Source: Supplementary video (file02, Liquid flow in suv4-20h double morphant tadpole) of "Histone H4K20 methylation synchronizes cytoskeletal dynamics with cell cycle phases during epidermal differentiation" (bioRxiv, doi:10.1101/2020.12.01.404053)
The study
The authors inject Xenopus embryos with translation-blocking morpholinos against SUV4-20H1 and SUV4-20H2, the enzymes that convert monomethylated histone H4 lysine 20 to its di- and trimethylated forms, and examine the larval epidermis. This skin normally carries multiciliated cells whose motile cilia beat together and drive liquid along the body surface.

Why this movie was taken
It is a test of surface liquid flow in embryos depleted of both enzymes (double morphants). An aqueous dye, red in the frames, is ejected from a fine needle close to the embryo surface, so the movement of the dye reports the movement of liquid. The colour view shows two whole animals on a blue background, one above the other, with the needle entering from the lower right. There are no labels; the paper does not say which animal is which, though the file name says a double morphant is filmed. Xenopus species, stage, frame interval and scale are not given for this movie.

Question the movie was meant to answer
How does dye released near the skin move over the surface of a double-morphant tadpole?

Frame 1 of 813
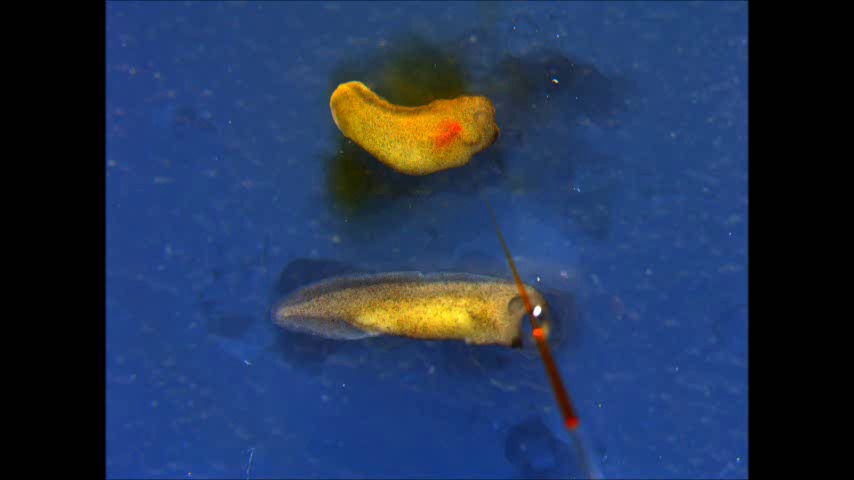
The larval *Xenopus* epidermis works as a fluid pump. Multiciliated cells are scattered among mucus-secreting goblet cells and ionocytes, and each carries around a hundred or more motile cilia. In normal larvae, their aligned beating sweeps water from head toward tail and ventrally, which probably helps to renew the boundary layer and clear mucus and microbes. This pump needs enough multiciliated cells, properly built axonemes and basal bodies oriented in a common direction. Dye released at the skin tests their combined output, so it cannot by itself tell which of these has failed if flow is weak.

The two animals differ in form. The lower one is straight and elongated, with translucent fins, a distinct eye and a dark cement gland beneath the head. The upper one is short, bent and opaque with yolk, with a poorly defined eye and no obvious fin, so its development is delayed or disturbed. The upper one is very probably the double morphant: the study's control-morphant movie shows the same two animals in the same places and puts dye only on the lower one.

A compact dye patch already sits on the upper animal's flank behind the head, and dye also tints its skin and the water along its back and below its tail end, so earlier releases have happened. The needle's visible shaft fades between the animals, but its line leads to this flank, so the fine tip probably lies close to the skin. Cilia are not resolved, and a single frame cannot show whether liquid is moving.

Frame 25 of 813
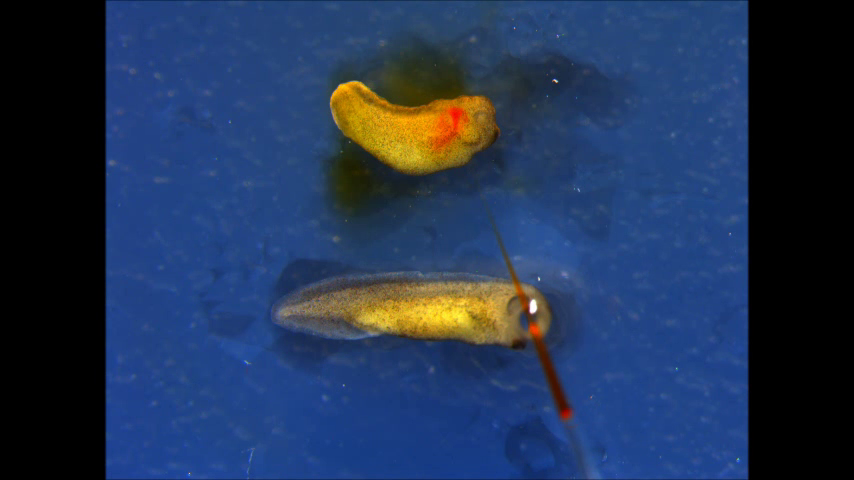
Liquid over the upper animal's skin is being loaded with fresh dye, but it shows little sign of being pumped away. A new, dense dye spot appears high on the flank just behind the eye at the very end of the interval, joining the older patch below it. At the same moment the rear of the dye column steps toward the needle tip, which shows that dye was expelled. The visible shaft points straight at the spot, so its fine end probably lies close to this skin.

The older dye's tailward and ventral edge hardly moves, so the larger patch mostly reflects new release and ejection pressure. Aligned, beating cilia would be expected to draw the dye into a streak toward the tail. Its lingering fits weak or uncoordinated ciliary drive, though dye trapped in mucus could also stay put. With no time scale and so few frames, slow transport remains possible. The lower animal's surface has not been tested in this movie, so there is no side-by-side comparison yet.

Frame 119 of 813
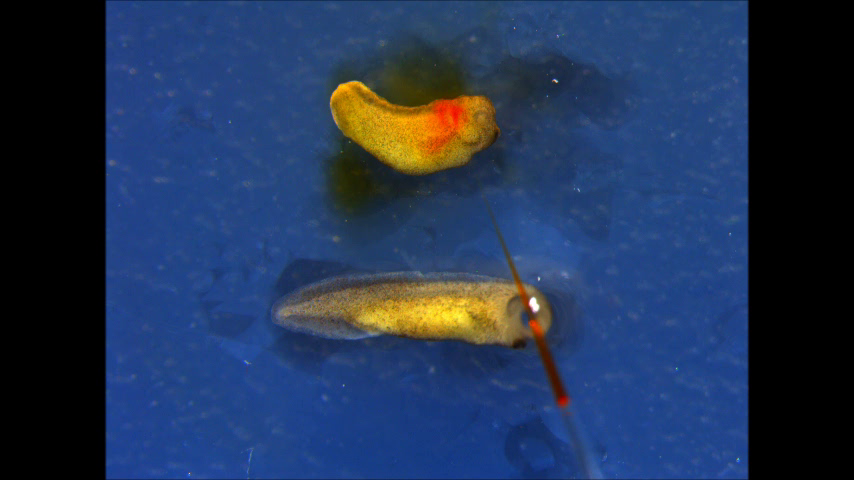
The upper animal's skin keeps its first dose in place and then takes a second one. Up to about frame 93 the compact spot behind the eye broadens into a diffuse patch that reaches the dorsal edge of the trunk, and the flank loses no measurable dye. At about frame 105 the rear of the dye column steps toward the needle tip and a fresh dense spot appears at the same place behind the eye, so the larger, denser patch at frame 119 is partly new dye.

The older dye's ventral edge creeps only slightly and no streak forms toward the tail or belly. A working field of aligned cilia would be expected to give the dye a consistent drift, as in normal *Xenopus* larvae, where skin flow runs tailward and ventrally. Diffusion and the push of ejection could account for most of this spread, although the patch widens tailward while its head-side edge stays put, so weak or local ciliary flow remains possible.

Poor net flow could reflect too few multiciliated cells, stunted cilia or misaligned beating, and this view cannot separate them. The lower animal's skin remains untested.

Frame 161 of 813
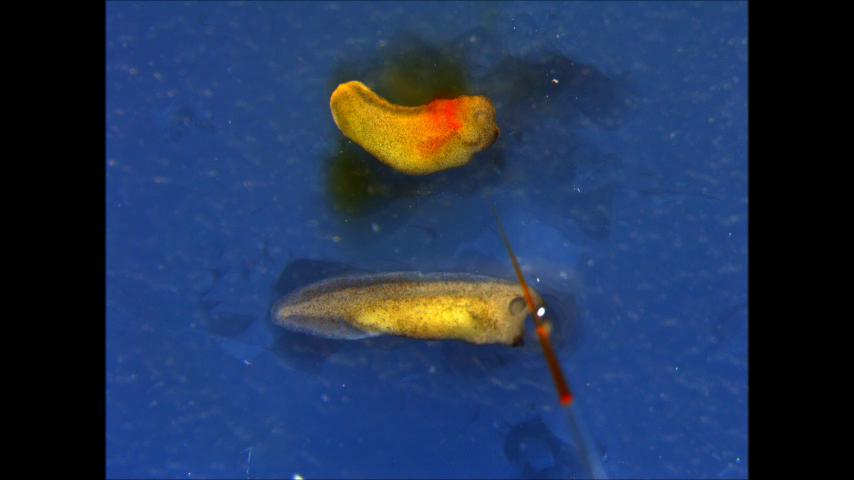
The liquid over the upper animal's flank is still mixing mostly in place, with little net transport. The compact core behind the eye loses definition and blends into its surroundings. The dorsal part of the patch gains a little ground tailward, and the older ventral part turns paler and more diffuse without forming a streak. No fresh dense spot appears, so this interval probably shows dye spreading after release has slowed or stopped.

Diffusion and residual currents could explain most of this slow blurring. The small tailward bias keeps weak ciliary drive possible, since surviving multiciliated cells could stir liquid locally without a coordinated stream. Dye held in mucus would also clear slowly.

The needle shifts slightly headward relative to the lower animal late in the interval, apparently being repositioned. That animal's head seems to change outline only because the water surface around the shaft bends the light. Its skin has received no visible dye, so the comparison is still missing.

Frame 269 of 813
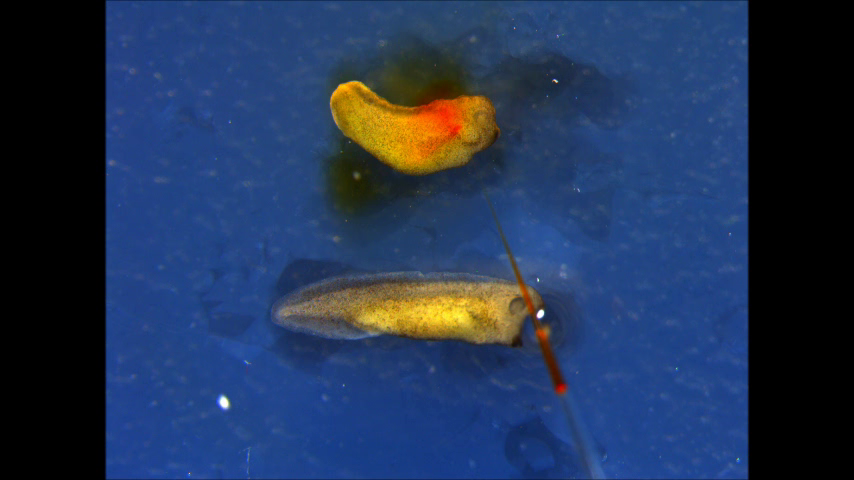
The upper animal's skin again receives dye without carrying it off in a stream. At about frame 201 the rear of the dye column steps toward the needle tip and a dense spot appears just behind the eye, so another dose was ejected. By frame 269 this spot has softened into the patch, dye extends slightly tailward along the back and past the dorsal outline, and the ventral part sends no streak toward the belly or tail. The flank keeps nearly all of the added dye.

The needle points dorsally and somewhat tailward, so ejection momentum could set the first direction of spread. But the patch keeps gaining on its tailward and ventral sides for tens of frames after the release, while its head-side edge stays put. Momentum alone is therefore a poor explanation; slow diffusion, dye sinking down the flank and weak ciliary drive all remain possible.

A bright floating particle moves quickly at about the time of the ejection, then drifts slowly past the lower animal. It lies well away from the skin, so it probably reports bulk or surface currents, perhaps set off by handling, rather than ciliary pumping. The lower animal's skin has still received no dye.

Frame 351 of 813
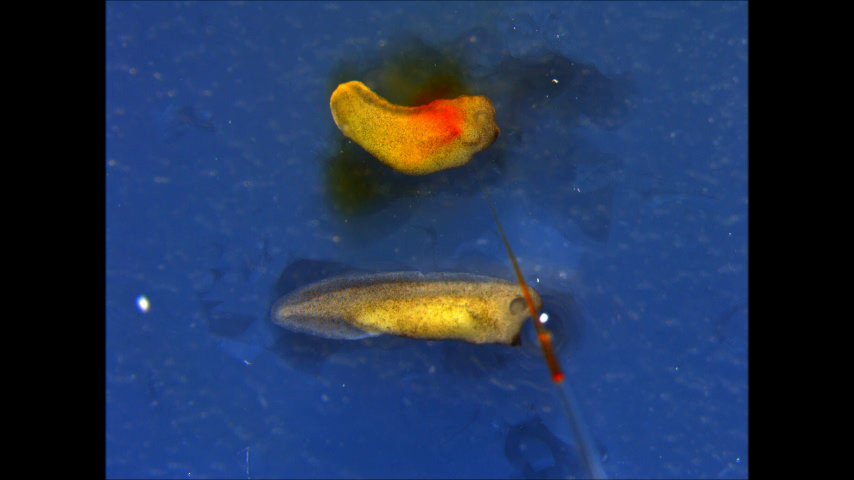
The upper animal's skin takes another small dose of dye and again fails to draw it into a stream. Around frame 296 the rear of the dye column steps toward the needle tip and the patch behind the eye becomes denser. Its core then softens, and the ventral part of the patch slowly darkens with dye again but sends no streak toward the belly or tail. Most of each dose has stayed near its release site. Ejection and diffusion can explain much of this, but the head-side edge does not blur as the ventral side gains dye, so weak local beating or sinking dye could be adding a slow drift.

The surrounding water does move. The large particle jumps as the dye is ejected, roughly along the needle's direction, and then slows. A smaller particle beside the upper animal's trunk moves the same way at about the same time. This shared, brief pulse strengthens the view that ejection or handling drives it, since ciliary pumping should be sustained. The dye near the skin barely follows, probably because it lies in a slow boundary layer or mucus. The lower animal remains untested.

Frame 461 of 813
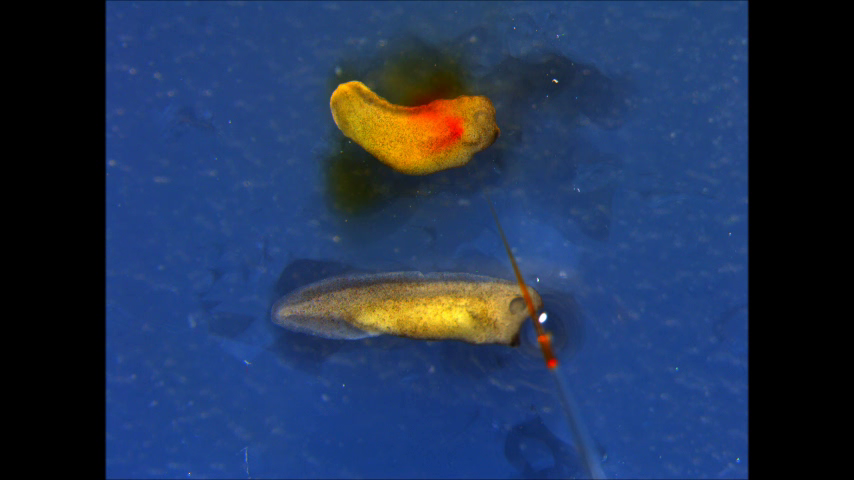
The upper animal's skin receives another dose of dye, and again the dye mostly stays near where it lands. Before that, the previous dose simply softens and pales behind the eye. At about frame 407 the rear of the dye column steps toward the needle tip and a dense spot appears on the flank, slightly ventral to the last one. By frame 461 this spot has softened, and the dye it lost has moved mainly ventrally and a little tailward into the older ventral patch, not as a streak that reaches the belly or tail.

Repeated doses at slightly different places all linger, which makes an unlucky release point a less likely explanation and favours weak net ciliary drive over this part of the flank. The short ventral shift is in the direction of normal skin flow but could also be dye sinking down the curved flank. Mucus retention and local, uncoordinated beating remain possible.

The large particle drifts slowly until about the time of ejection, then leaves the field abruptly, again consistent with a pulse from ejection or handling. The lower animal still receives no dye on its skin.

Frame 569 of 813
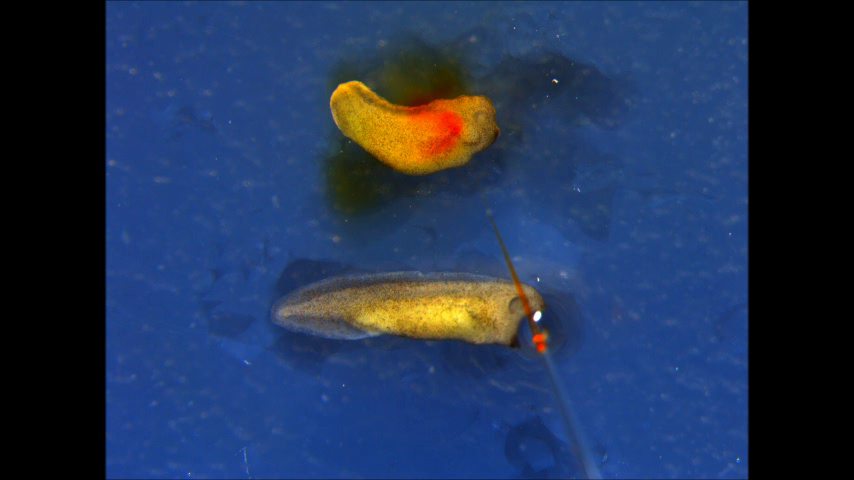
The upper animal's skin takes a sixth dose of dye and still builds no sustained surface stream. Up to about frame 501 the previous dose only softens. The needle then shifts and, between about frames 515 and 529, the rear of its dye column steps toward the tip in two moves; a dense spot forms just behind the eye, at almost the same place as the last one. By frame 569 this spot has blended into a broad patch that still ends sharply near the head and fades over the anterior trunk.

A short, diffuse lobe points ventrally and tailward, the direction of normal *Xenopus* skin flow, so weak or local ciliary drive deserves some weight. However, the lobe was partly there before this dose and does not lengthen into a streak afterward, so dye accumulation, diffusion and ejection remain sufficient explanations. Dye persisting through repeated doses fits poor net clearance, whether from few, defective or misaligned cilia, or from mucus retention. The lower animal's skin remains untested.

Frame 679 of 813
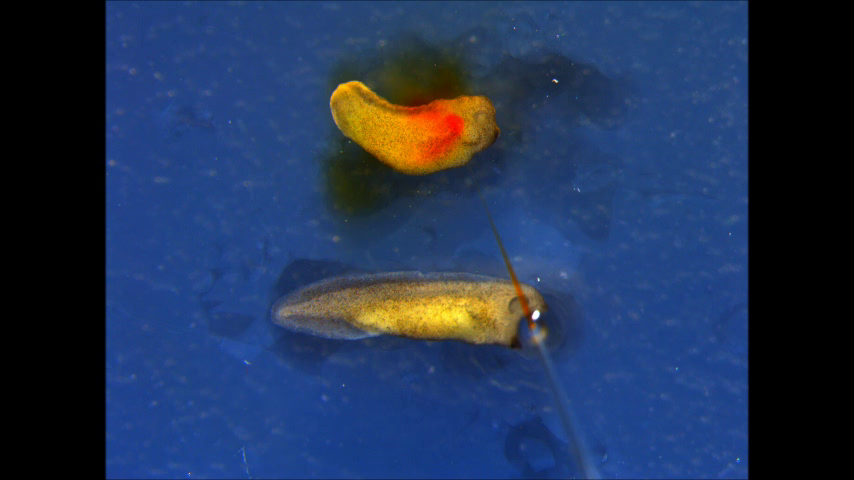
The upper animal's skin goes through a pause between doses without clearing the dye, which makes it an informative test. From frame 569 to about 642 the rear of the dye column stays put, so little or no new dye is being pushed out. Over that time the dense core behind the eye fades into its surroundings, while the patch keeps its sharp head-side edge and the dye measured over the flank falls by only about 4%. Coordinated cilia would be expected to sweep such a patch away once supply stops.

The ventral-tailward lobe becomes a little more distinct and slightly longer as the core fades, so dye is being moved slowly within the patch. Weak residual beating could do this, as could dye sinking down the curved flank, and neither makes a continuous stream.

From about frame 651 the dye column's rear retreats toward the tip, and by frame 665 a new dense spot sits behind the eye, showing renewed ejection. The lower animal remains untested.

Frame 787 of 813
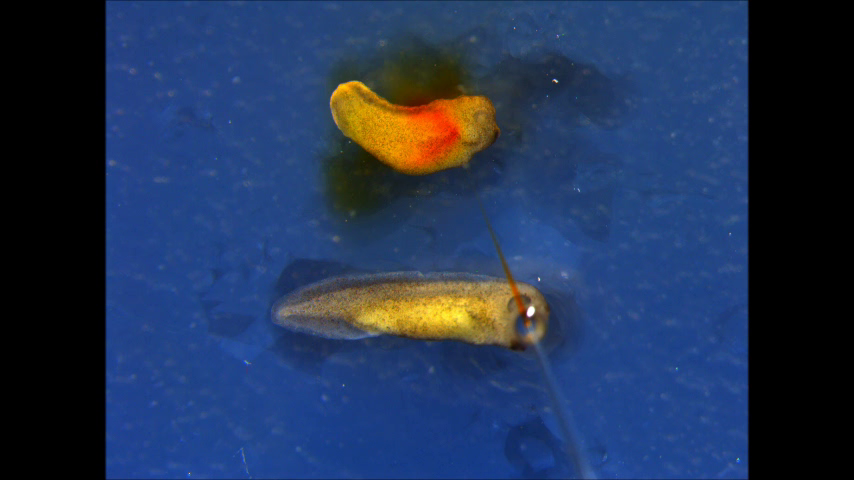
The upper animal's skin redistributes its latest dose slowly, and this time with a visible directional bias. The dense spot behind the eye persists to about frame 697, then softens and merges into the patch by roughly 733 to 751. Meanwhile the ventral-tailward lobe becomes stronger and a faint tint creeps across the belly toward its ventral edge, yet no stream leaves the trunk. The dye measured over the flank falls by less than a tenth in about 110 frames.

The head-side edge stays sharp, and I should have given this more weight earlier, because diffusion alone should blur dye headward too. Weak residual ciliary drive toward the tail and belly could hold that edge, as could the contour behind the head, mucus, or dye sinking along the flank. The best reading is therefore poor net clearance rather than no flow at all. Whether cilia are too few, defective or misaligned remains unresolved.

By frame 787 the needle has shifted slightly tailward, with no new dense spot. The lower animal still receives no dye, so the movie offers no internal comparison.

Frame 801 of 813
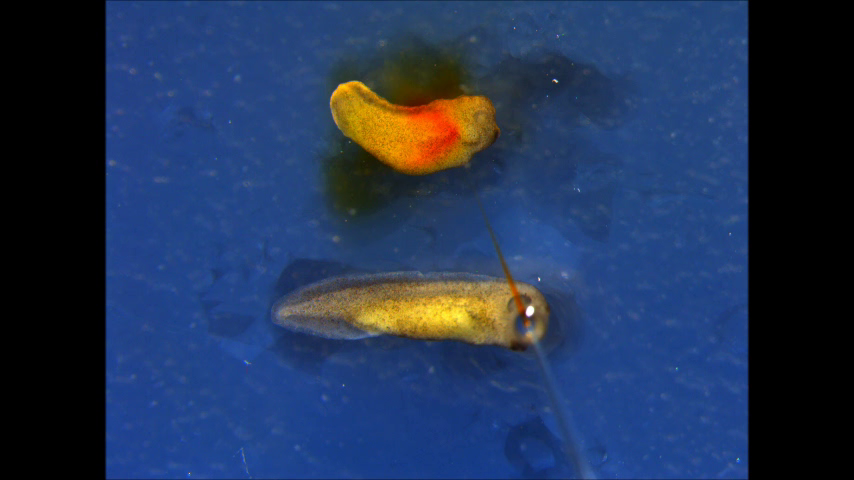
The upper animal's skin shows no resolvable transport over this short interval. The patch behind the eye keeps its sharp head-side edge, its dorsal part and its ventral-tailward lobe. No new dense spot forms, and the rear of the dye column stays in place, so little or no dye is being added. Nearby particles also hold still, so bulk currents are weak, and any sustained surface pumping over the flank must be too slow to shift the patch visibly in 14 frames.

A dye-tinted haze lies beyond the back and on the ventral side toward the tail, so my statement that no stream leaves the trunk does not mean all the dye stayed on the skin. Some has probably escaped by diffusion, ejection, sinking or weak ciliary drive. Poor net clearance remains the best reading, with its cellular cause unresolved and the lower animal still untested.

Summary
In normal *Xenopus* larvae, multiciliated epidermal cells beat in a shared direction and sweep liquid tailward and ventrally. Here the skin of the short, bent, yolk-rich upper animal, very probably the double morphant, receives repeated dye doses and clears them poorly. Dye already marks its flank, and tints the water beside it, at frame 1. Seven doses follow, with new dense spots behind the eye at about frames 25, 105, 201, 297, 407, 529 and 665. Each spot blurs largely in place, and the flank accumulates dye from dose to dose. In the pauses it loses little: about 4% between frames 569 and 637, and less than a tenth between 679 and 801. Over the whole movie, dye spreads slowly along the back, into a ventral-tailward lobe and finally as a faint tint over the belly, while the head-side edge stays sharp. Frames 787 to 801, a single refresh of the picture, show no resolvable transport. Brief particle movements coincide with several ejections, so they report handling or bulk currents better than ciliary pumping. The straight lower animal's skin never receives visible dye in this movie.

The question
Dye released near the skin of the presumed double morphant mostly lingers behind the eye and spreads slowly, with a weak tailward and ventral bias and no sustained stream. Frames 119 to 161, 569 to 642 and 679 to 801 show this best. The control-morphant movie of the same two animals supplies the missing comparison: there, a dose on the lower animal's flank leaves its release site and travels about 40% of the body length tailward and ventrally in roughly 125 frames. In the upper animal the tailward edge of the patch gains only about a quarter of its shorter body length in 810 frames, more than ten times slower if both movies run at the same rate. The movie therefore supports severely reduced net surface flow but not a complete absence of flow, because ejection, diffusion, sinking and weak ciliary drive overlap. The animals are unlabelled and only one of each is shown, time and scale are missing, and the two differ in shape. Cilia are not visible, so the movie cannot say whether multiciliated cells are too few, poorly ciliated or misaligned.

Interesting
1. The dye keeps a sharp head-side edge while its ventral-tailward side gains dye, both after doses and in pauses (most clearly frames 407 to 801). This is the direction of flow over the control animal, so some directed beating may survive, although body contour, mucus or sinking could do the same. Confidence is low to moderate. Tracking beads on animals turned to different orientations, before and after stopping cilia, would separate these causes.

2. The upper animal is short and bent, with a poorly defined eye and no obvious fin. Earlier work on *Xenopus* Suv4-20h double morphants reported eyes with little or no retinal pigment on the injected side, but no obvious defect in early axial extension (PMC3561085). The poor eye therefore fits the identification, while the short, bent body may reflect a wider developmental delay or failure that could also affect the skin. The difference in form is clear, but its cause is uncertain. Stage-matched controls, morpholino-resistant mRNA rescue and one-sided injection would test this.

3. The haze beyond the back grows redder between frames 1 and 351. The control movie shows the same animal in the same place without this tint, so the haze is very probably dye in the water, much of it left by releases before frame 1, rather than light scattered from the animal. Some new dye apparently leaves dorsally. Confidence is moderate for dye, low for what moves it. Fluorescent dye viewed from the side would show how dye leaves the skin.

